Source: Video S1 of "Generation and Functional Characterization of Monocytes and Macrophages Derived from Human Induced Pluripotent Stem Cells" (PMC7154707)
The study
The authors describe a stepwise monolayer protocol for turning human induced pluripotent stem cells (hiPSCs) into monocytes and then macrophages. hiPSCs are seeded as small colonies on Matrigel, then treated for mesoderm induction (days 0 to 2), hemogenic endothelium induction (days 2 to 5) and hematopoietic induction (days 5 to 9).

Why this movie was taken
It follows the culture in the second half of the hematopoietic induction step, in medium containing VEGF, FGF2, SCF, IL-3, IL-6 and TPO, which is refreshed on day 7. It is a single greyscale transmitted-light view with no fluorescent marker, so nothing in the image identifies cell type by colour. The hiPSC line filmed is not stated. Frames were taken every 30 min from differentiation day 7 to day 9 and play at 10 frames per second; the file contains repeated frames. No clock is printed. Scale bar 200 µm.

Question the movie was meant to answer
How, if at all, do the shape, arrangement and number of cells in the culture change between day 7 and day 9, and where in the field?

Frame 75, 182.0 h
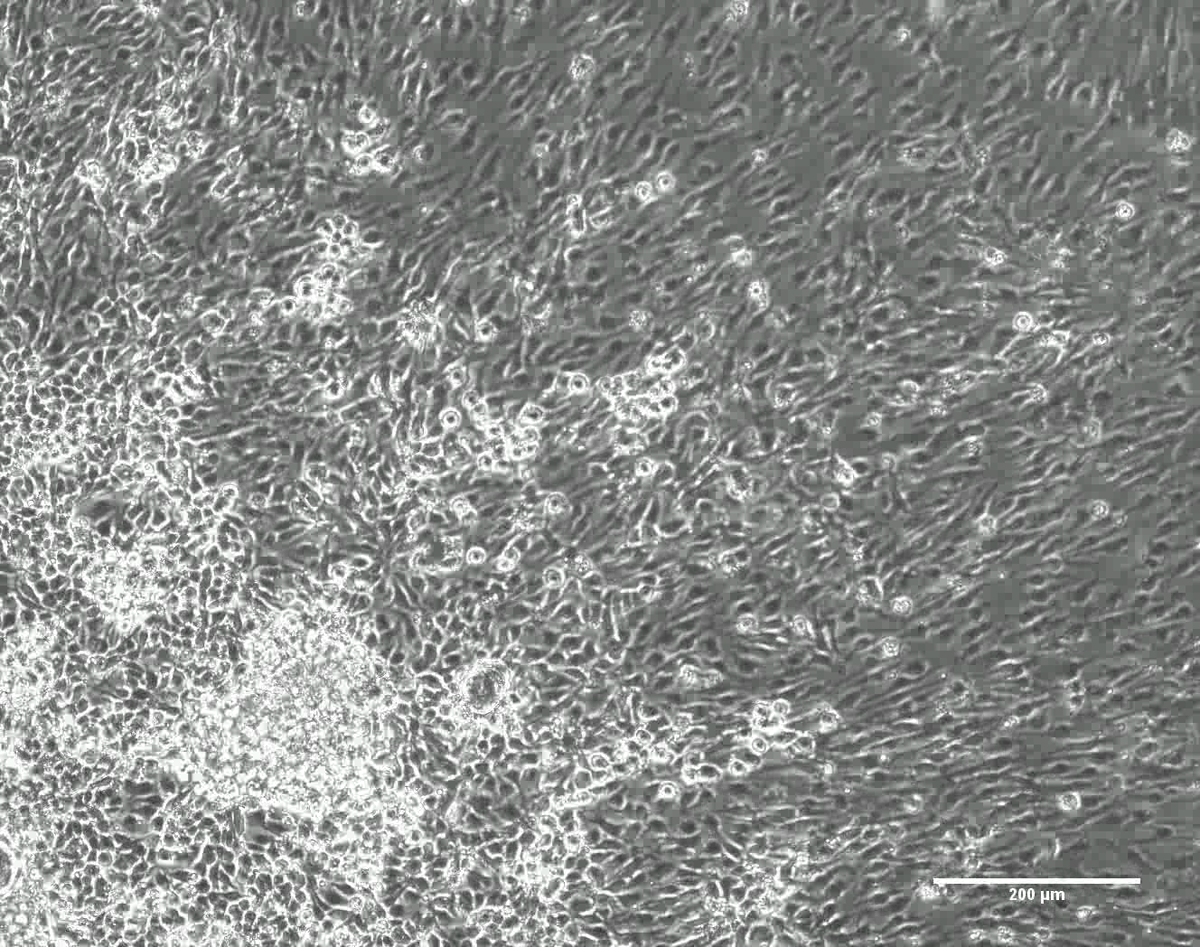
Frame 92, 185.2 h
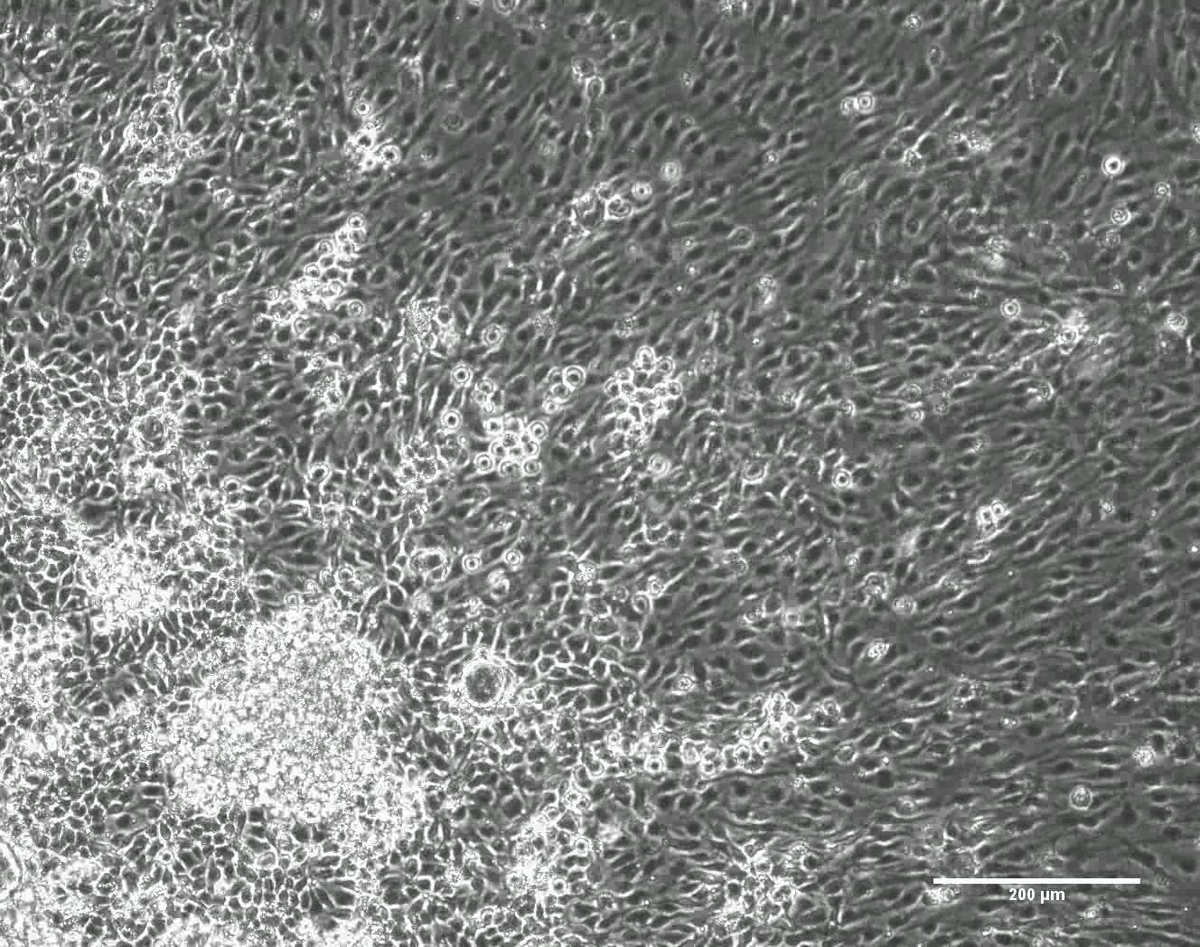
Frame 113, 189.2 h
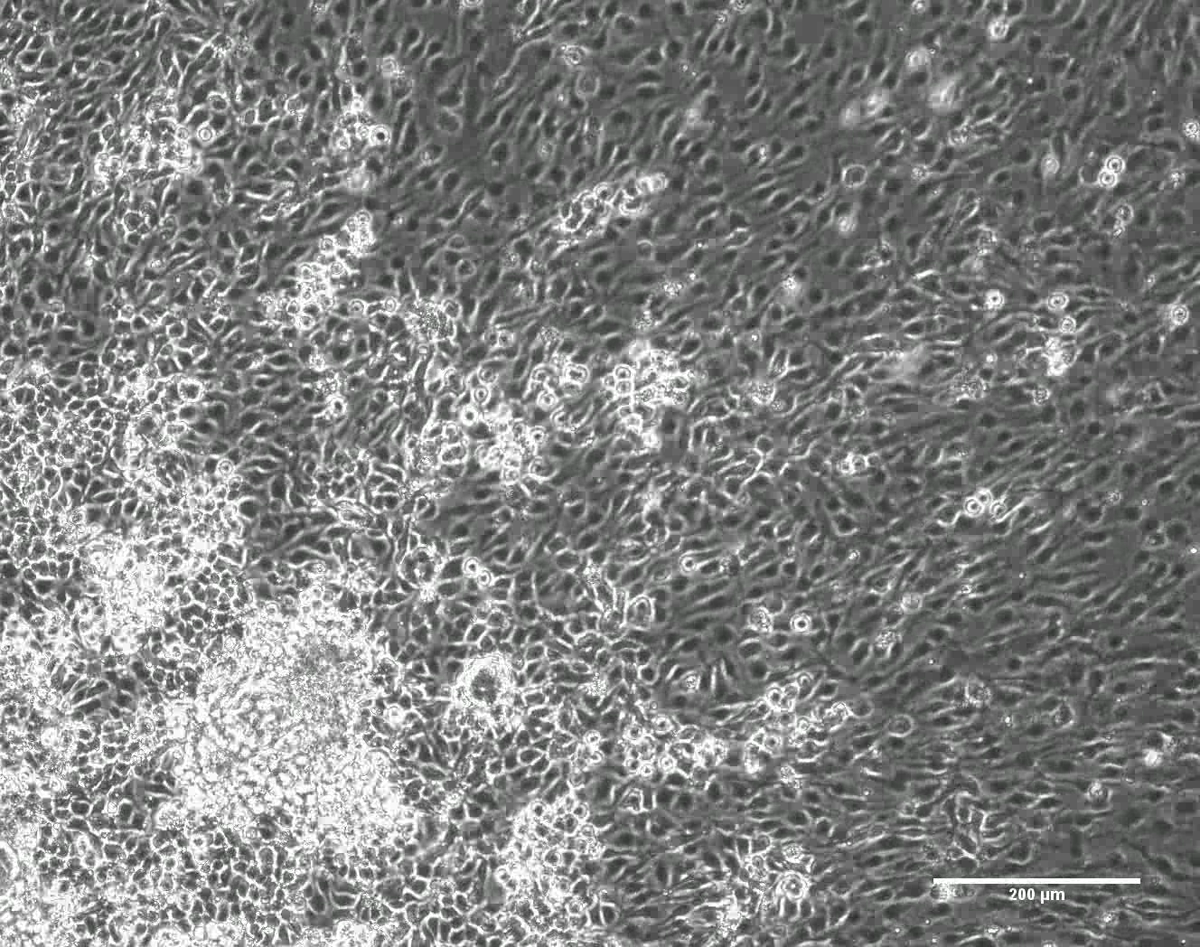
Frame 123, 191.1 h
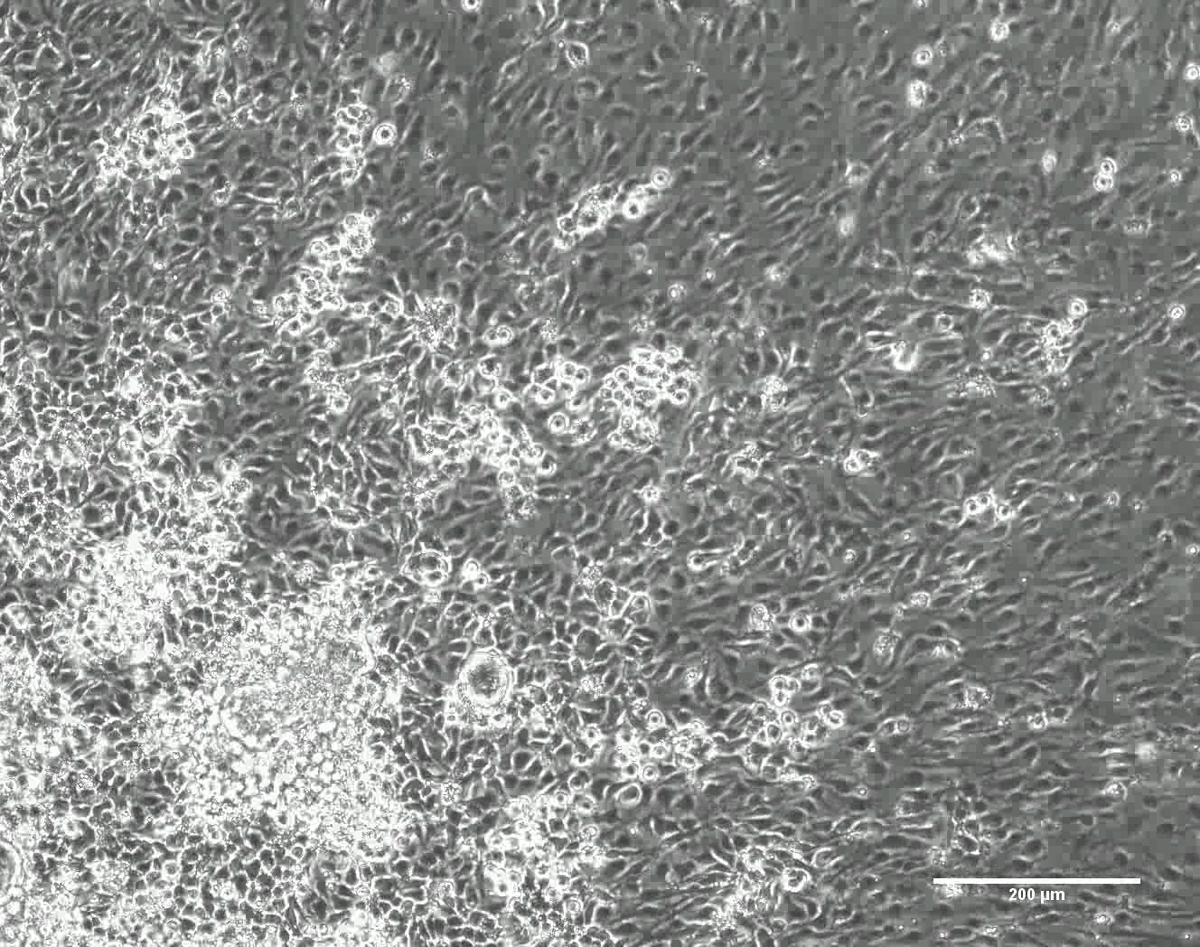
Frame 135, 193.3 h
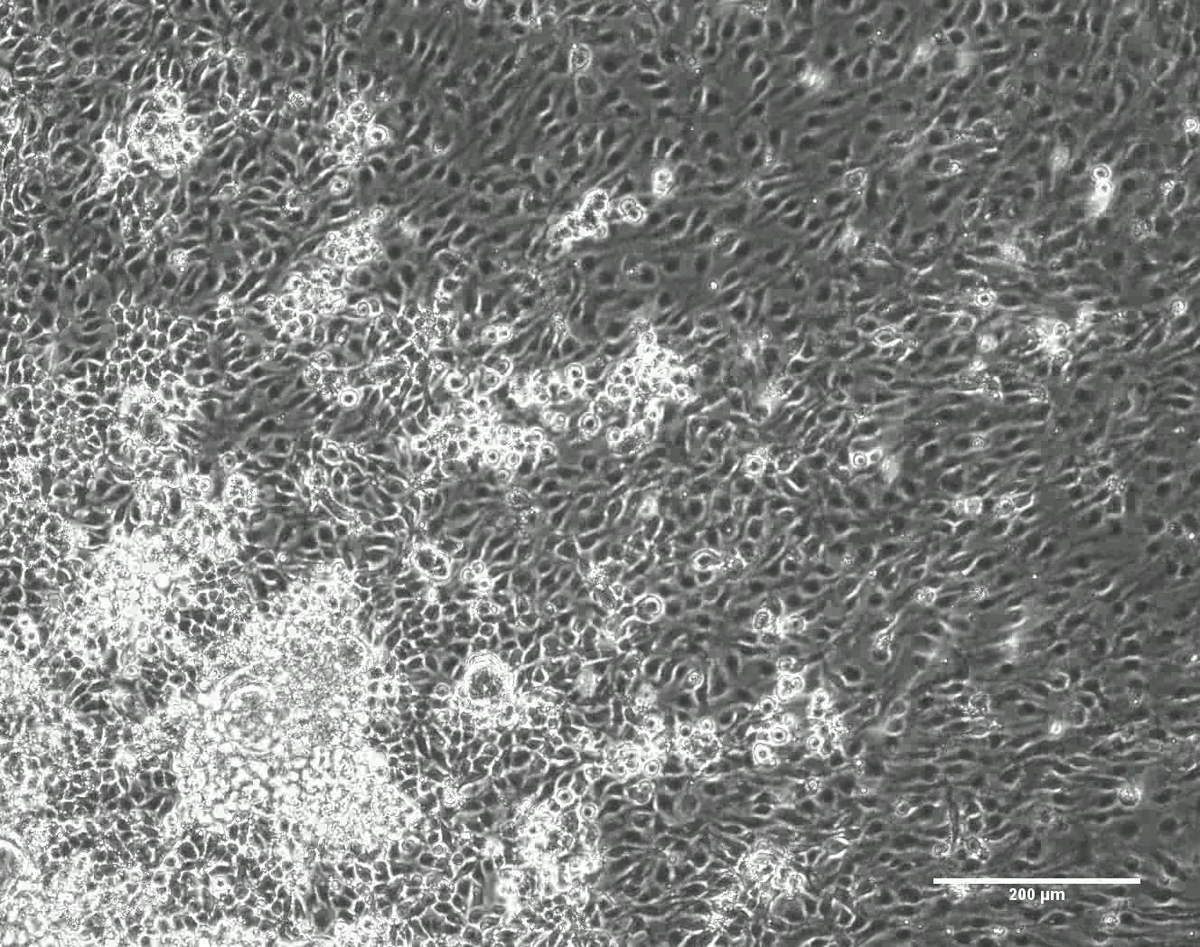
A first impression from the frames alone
A stationary bright-rimmed ring about 40 µm wide changes shape for over 30 h and is not explained by the notes. Seen: a closed or C-shaped bright outline sits at nearly the same place from about 182-183 h to 216 h. It is oval near 183-191 h, a thick ring near 199 h, open like a C near 201 h, heart-shaped or angular near 202-207 h, and has round cells at or inside its border by 213-216 h. A fainter loop near this place at 168 h may be a precursor. Inference: it is too long-lived for a mitotic cell and too stationary for a loose cell. It could be a small lumen or hole bordered by adherent cells, an incipient dome, one very large cell, or a rim from which round cells bud. Established: hemogenic endothelium can release round cells from lumen-like structures, but nothing here proves endothelium. If it is a budding rim, it would be the most local emergence site in the field.

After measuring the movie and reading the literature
Long-lived bright ring is probably a cell nest
In a human stem-cell culture making blood cells, one bright ring about 45 µm wide stays in place for about 33 hours while changing shape, and in most images bright lines divide its inside, which suggests a small raised nest of a few cells rather than a hole.

What this movie cannot show comes first. It has no label and no z-stack, so cell borders, cell type and a hidden cavity cannot be tested. Everything below concerns one structure.

Blood-forming cells in this culture arise from a flat adherent layer: some round up and leave, others stay attached in clumps. The first reader asked whether one long-lived bright ring was a lumen, a dome, a giant cell or a rim from which cells bud.

The ring is real. The 256 frames hold 107 distinct images and drift is small. At x 435, y 562 a ring about 45 µm wide lasts from about 182 h to 216 h. Followed through 72 images, its median ring score is 53, against 26 for controls, and 0 of 693 controls reach it. A simpler brightness map did not single it out. The oval, C-like and heart-like shapes are visible. The ring at 168 h is not its continuous precursor: it is gone at about 175-177 h, then a flat polygonal outline appears and rises into the lasting ring.

By eye, bright lines clearly divide the inside in about 45 of 72 images, with two compartments at 184 and 190 h and three at 203 and 206 h; about 27 images are unclear or undivided. The automatic count agrees only in part. At the strictest setting it finds division in 24 of 72 site images, against 3 of 72 in the larger ring nearby, but at loose settings the larger ring scores as high or higher. I therefore infer, at 0.7, a raised nest of about two to four cells. A lumen or one giant cell is less likely but not excluded. There was no net rotation.

Budding rests on 1 candidate. A small compartment lies inside the upper-left rim at frame 232, and a sphere sits just outside it at frame 233 and later stands apart. The gap is about 27 min, so arrival from above remains possible. The right-hand spheres were there before they touched the nest, and the large clusters gather more round cells than this site. One second site forms a similar clump and then expands.

The source paper says round cells stay attached before release but does not describe this nest in the passages read; Figure 1 shows one day 9 still. The nearest paper opened, PMC6962646, reports compact attached clusters that give round cells. What remains is a single example, unusual mainly in staying small for 33 h.

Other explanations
Lumen or hole bordered by adherent cells (0.1): for, the closed rim and 27/72 images without clear partition. Against, changing partitions in about 45/72. A lumen beneath cells cannot be excluded without a z-stack.

One very large or multinucleate cell (0.1): for, a single elongated body at 199 h and undivided images. Against, two or three separated compartments at 184, 190, 203 and 206 h.

Cell-in-cell (0.05): for, a round compartment with a crescent at 186 h. Against, later side-by-side compartments.

Chance loop or debris (0.05): 0/693 controls match, but the site was chosen after viewing, so this shows that it is unusual, not what it is.

Budding rim, as an added property of any of these (0.25): 1 candidate event. At frames 231-232 a small compartment lies inside the upper-left rim; at frame 233 a sphere sits just outside there, and by frame 240 it stands apart. No free sphere is visible on that side one image earlier. Against: 1 event, a gap of about 27 min, no trace of identity, and arrival from above is possible. The right-hand spheres were beside the nest before touching it. The reader's 'most local emergence site' is not supported: large clusters nearby gather many more round cells.

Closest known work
Nearest: PMC6962646 (opened by keyword). Transcription-factor-programmed human iPSCs form 'compact clusters with adherent cells loosely connected to the surface' that enlarge and give round suspension cells. Same: compact attached clusters as a source of round cells. Differs: other induction; in the passages read, no few-cell nest followed in time. Left as new: the 33-h shape history of 1 small nest that does not enlarge much.

PMC4263995 (opened by keyword): hemogenic progenitors on OP9 form hematoendothelial clusters. Differs: cluster types and counts, not one nest over time.

PMC5940870 (opened by keyword): hemogenic endothelium is still flat at weak CD43, and round CD43-high cells come later. Same flat-to-round order; bulk kinetics.

PMC5356295 (opened by keyword): nothing relevant in the passages returned.

PMC7154707 (source, opened): attached round cells precede release.

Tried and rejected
Halo-fraction persistence map: the site was only at the 89th percentile of the field right of the core, so it failed to single the site out. Threshold segmentation: 40/82 images. Automatic compartment count: noisy, and threshold-dependent when rerun at eight settings (24-52 of 72; the large ring scores higher at loose settings). Cell gain over time: not shown. Net rotation: 50 degrees over 35 usable steps, sign-flip p 0.38, while a synthetic 20-degree turn was recovered. Continuity with the 168 h ring: ring absent at about 175-177 h.

